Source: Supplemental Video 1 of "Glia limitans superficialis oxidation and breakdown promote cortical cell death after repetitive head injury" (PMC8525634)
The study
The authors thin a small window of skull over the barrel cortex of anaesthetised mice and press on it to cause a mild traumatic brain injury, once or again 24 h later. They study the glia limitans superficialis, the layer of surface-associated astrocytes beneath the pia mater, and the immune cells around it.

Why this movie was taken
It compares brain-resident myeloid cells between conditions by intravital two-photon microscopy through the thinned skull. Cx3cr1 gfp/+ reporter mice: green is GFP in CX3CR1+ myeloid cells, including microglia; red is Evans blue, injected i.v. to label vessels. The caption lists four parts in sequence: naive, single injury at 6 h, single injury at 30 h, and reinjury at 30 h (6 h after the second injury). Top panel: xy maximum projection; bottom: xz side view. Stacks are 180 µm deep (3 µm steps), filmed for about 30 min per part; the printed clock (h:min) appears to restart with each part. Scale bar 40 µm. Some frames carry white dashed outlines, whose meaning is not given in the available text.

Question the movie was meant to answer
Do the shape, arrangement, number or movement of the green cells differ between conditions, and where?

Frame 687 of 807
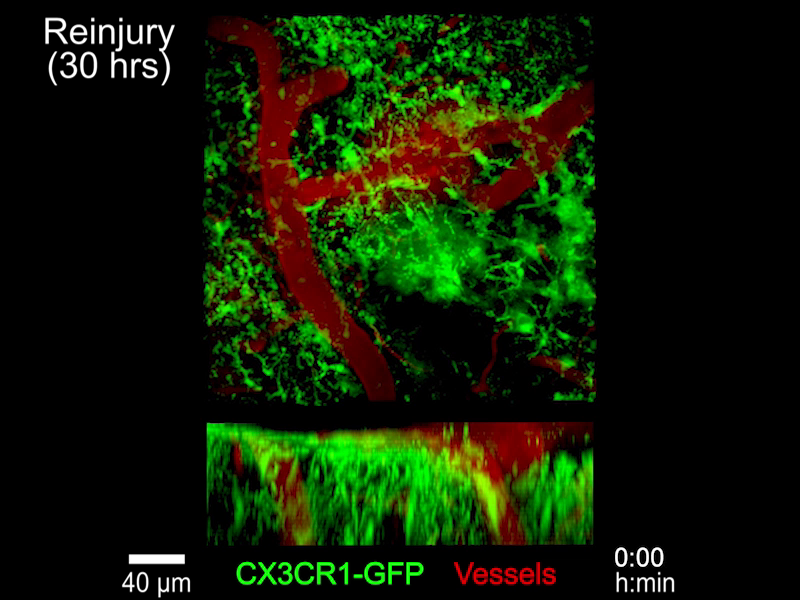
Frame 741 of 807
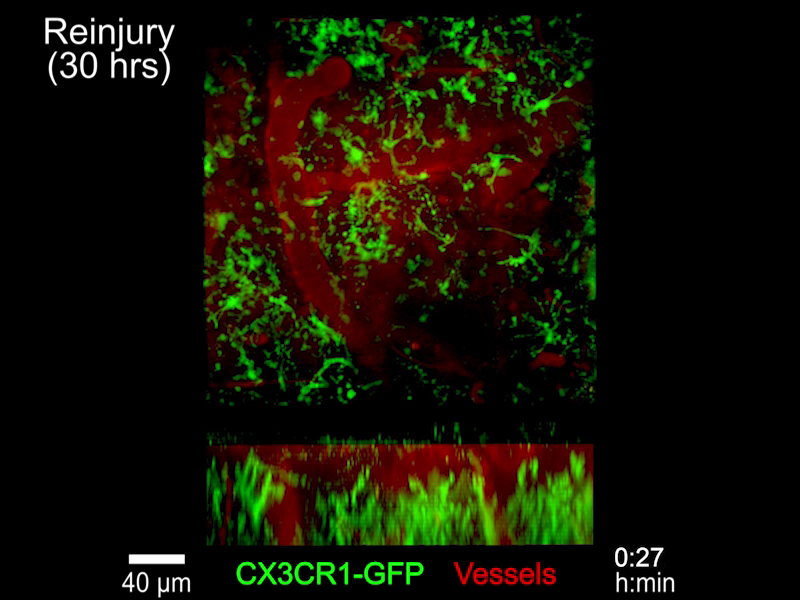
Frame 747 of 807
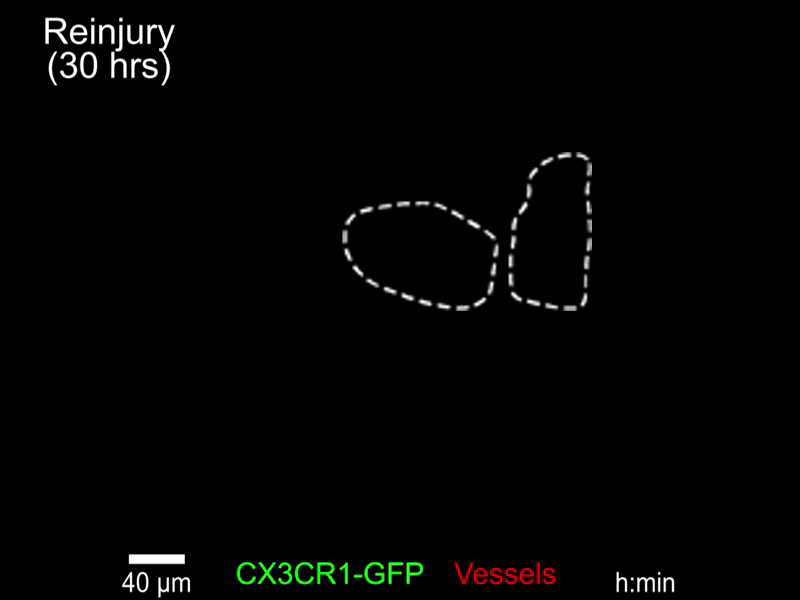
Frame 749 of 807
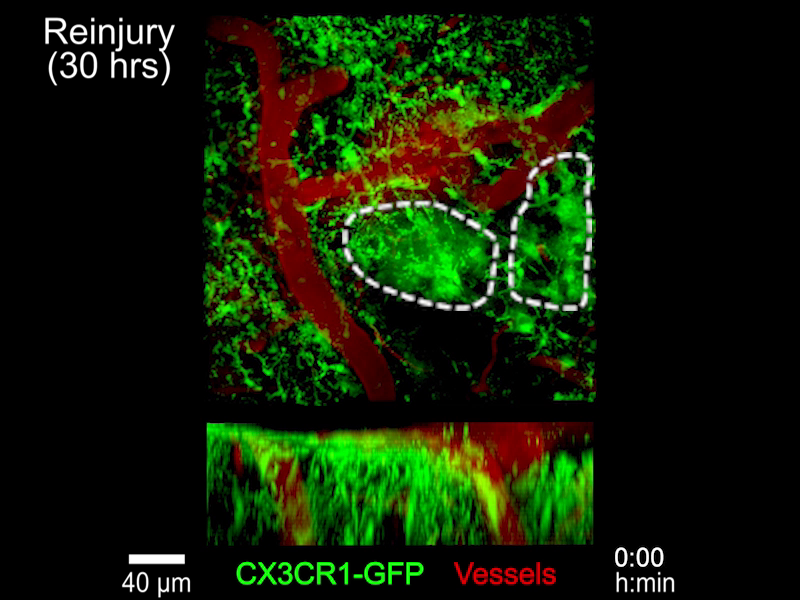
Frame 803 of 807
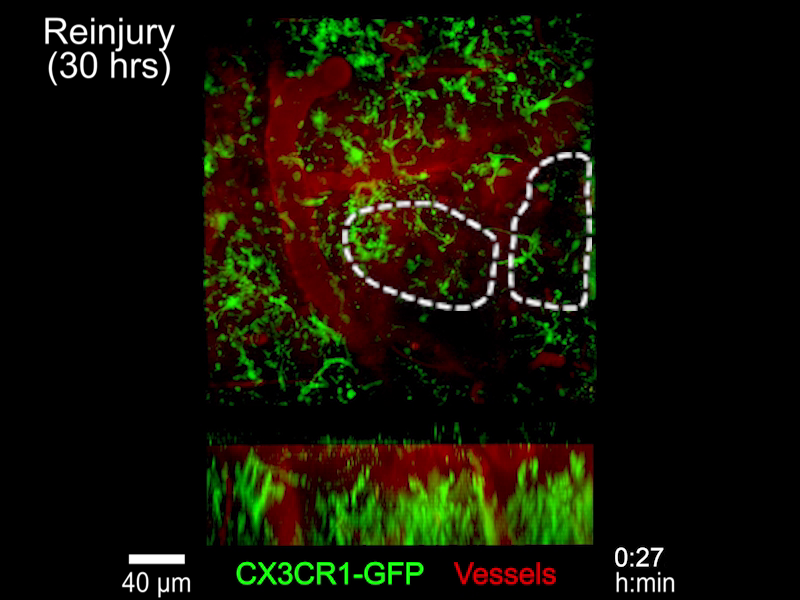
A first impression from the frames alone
Confluent surface GFP sheets are present after reinjury but dissolve within about 15 minutes. Frames show both areas starting as veil-like GFP between thicker processes at 0:00 and fading together, mostly by 0:15, while cells elsewhere lose much less signal. At 6 h after one injury, a flattened sheet lasted at least 24 minutes (0:32 to 0:56). Related work describes sheet-like 'jellyfish' microglia over damaged surface astrocytes. Inference: cells injured twice can still start the covering response but cannot hold it, either because they withdraw lamellae or because their membranes fail and soluble GFP escapes. The tissue also moves in depth, and the side view may contain a processing edge, so the amount of real loss is uncertain.

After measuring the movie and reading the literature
Green haze fades over a twice-injured brain surface
In the one twice-injured field filmed, two smooth patches of green haze near the mouse brain surface lose most of their signal within about 15 minutes, and the authors' video legend already says the outlined patches are green protein leaking from dying immune cells, which the movie alone cannot prove.

The decisive tests for cause, a death dye, a membrane-bound reporter and raw depth stacks, are not available. What can be said is that green haze really fades in one twice-injured field, and that the authors have already offered an explanation.

The reinjury part holds ten time points, three minutes apart, shown three times. Both outlined patches fade: broad green drops from 109 to 14 on the left and from 78 to 4 on the right by 0:15. Very broad signal over the whole panel falls from 11.4 to 0.5. It does not fall in this way in the naive or 30 h single-injury fields, but it halves at 6 h.

The signal is smooth and shows no cell borders. From 0:06 onward, 17 of 22 fine objects inside the outlines can still be matched at 0:27, above every chance offset in each outline, while the haze continues to fall. From 0:00 the same count is 9 of 17, not clearly above chance. By 0:06 more than half of the haze is gone, so I cannot say that cells under it came through the main loss unchanged. The right outline also loses fine signal.

Several results weaken a purely cellular reading. Three of four broad green patches outside the outlines also vanish. Green cells sink by 19 to 41 pixels in the side view, while faint structures above stay still in 7 of 7 steps. Red is cut at a flat row from 0:06, a processing edge. The 30 h single-injury field sinks 25 pixels without losing very broad signal, but that signal is mostly cell bodies and so is a weak control. Step by step, sinking and fading are only weakly coupled. Red dye follows the fade in about 70% of left and 91% of right haze pixels, so dye masking is at most a minor part.

The source settles novelty. Its legend says the outlined regions show GFP leaking out of dying cells. Figure 2 and Figure S2 plot loss of myeloid cells, Figure S1 fewer Iba1 cells, and Figure 1 more dead cells. None plots this fade.

I put escaped GFP or debris at about 50%, an optical or depth effect at 33%, and withdrawal of living sheets at 12%. No cell was seen to burst. The other two movies use another reporter, so repetition is untested. The nearest outside paper opened, PMC12504616, images the same reporter at the glia limitans; the passages read show no such haze.

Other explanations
1. Optical or depth effect as main cause: out-of-focus, scattered or meningeal green signal lost as the cortex sinks or by processing. For: sinking in all bands tracked; 3 of 4 outside patches go too; faint structures above the gap fit zero shift in 7 of 7 steps (r 0.55-0.89); red is clipped. PMC12504616 shows that dural collagen can give a faint second-harmonic signal in green. Against: the 30 h single-injury field sinks 25 px without net loss of very broad signal, but that signal is mostly cell bodies, so this is a weak control. About 33%.
2. Withdrawal of living sheets (the reader's first inference). For: a flattened cell persists at 6 h. Against: no cell borders; patches fade together; no lasting gain in fine signal in either outline. Not excluded. About 12%.
3. Bleaching or display threshold alone. Against: no comparable loss in 2 of 3 comparison fields. About 3%.
4. Masking by leaked red dye. Against: fade comes first in 69-73% (left) and 91-92% (right) of haze pixels; it could still contribute in about a quarter of the left patch. About 2%.

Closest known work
PMC8525634 (source, opened): same movie and same outlines, explained as GFP leaking from dying cells. Left over: the fade curve, loss of patches outside the outlines, and sinking of the cortex, none of which gives a new biological claim. PMC12504616 (passages opened): two-photon imaging of CX3CR1-GFP cells with a glia limitans reporter; it separates surface macrophages from microglia and notes second-harmonic collagen signal in green; the passages read show no reinjury or fading haze. PMC3930079 (recalled as the group's 2014 single-injury study with "jellyfish" microglia) could not be opened, a lead only. PMC7597018 and PMC7077429 were seen as search openings only.

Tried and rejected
- Fixed-mask retention: dropped as headline, naive also fell to 0.54.
- First depth tracker hit its 24 px limit; replaced by a cumulative tracker that reads 0-1 px in naive and 6 h.
- First strip test tried only downward shifts and could be fooled by fixed horizontal edges; repeated both ways with row means removed, zero shift in 7 of 7 steps.
- First object count used a single chance offset; repeated with 24 offsets, which weakened the claim that cells persist from 0:00.
- The claim that loss is confined to the outlines is dropped: 3 of 4 outside patches vanish.
- LysM depth tracking gave different red and green answers and was not used. No depth in µm is given: vertical scale uncertain.

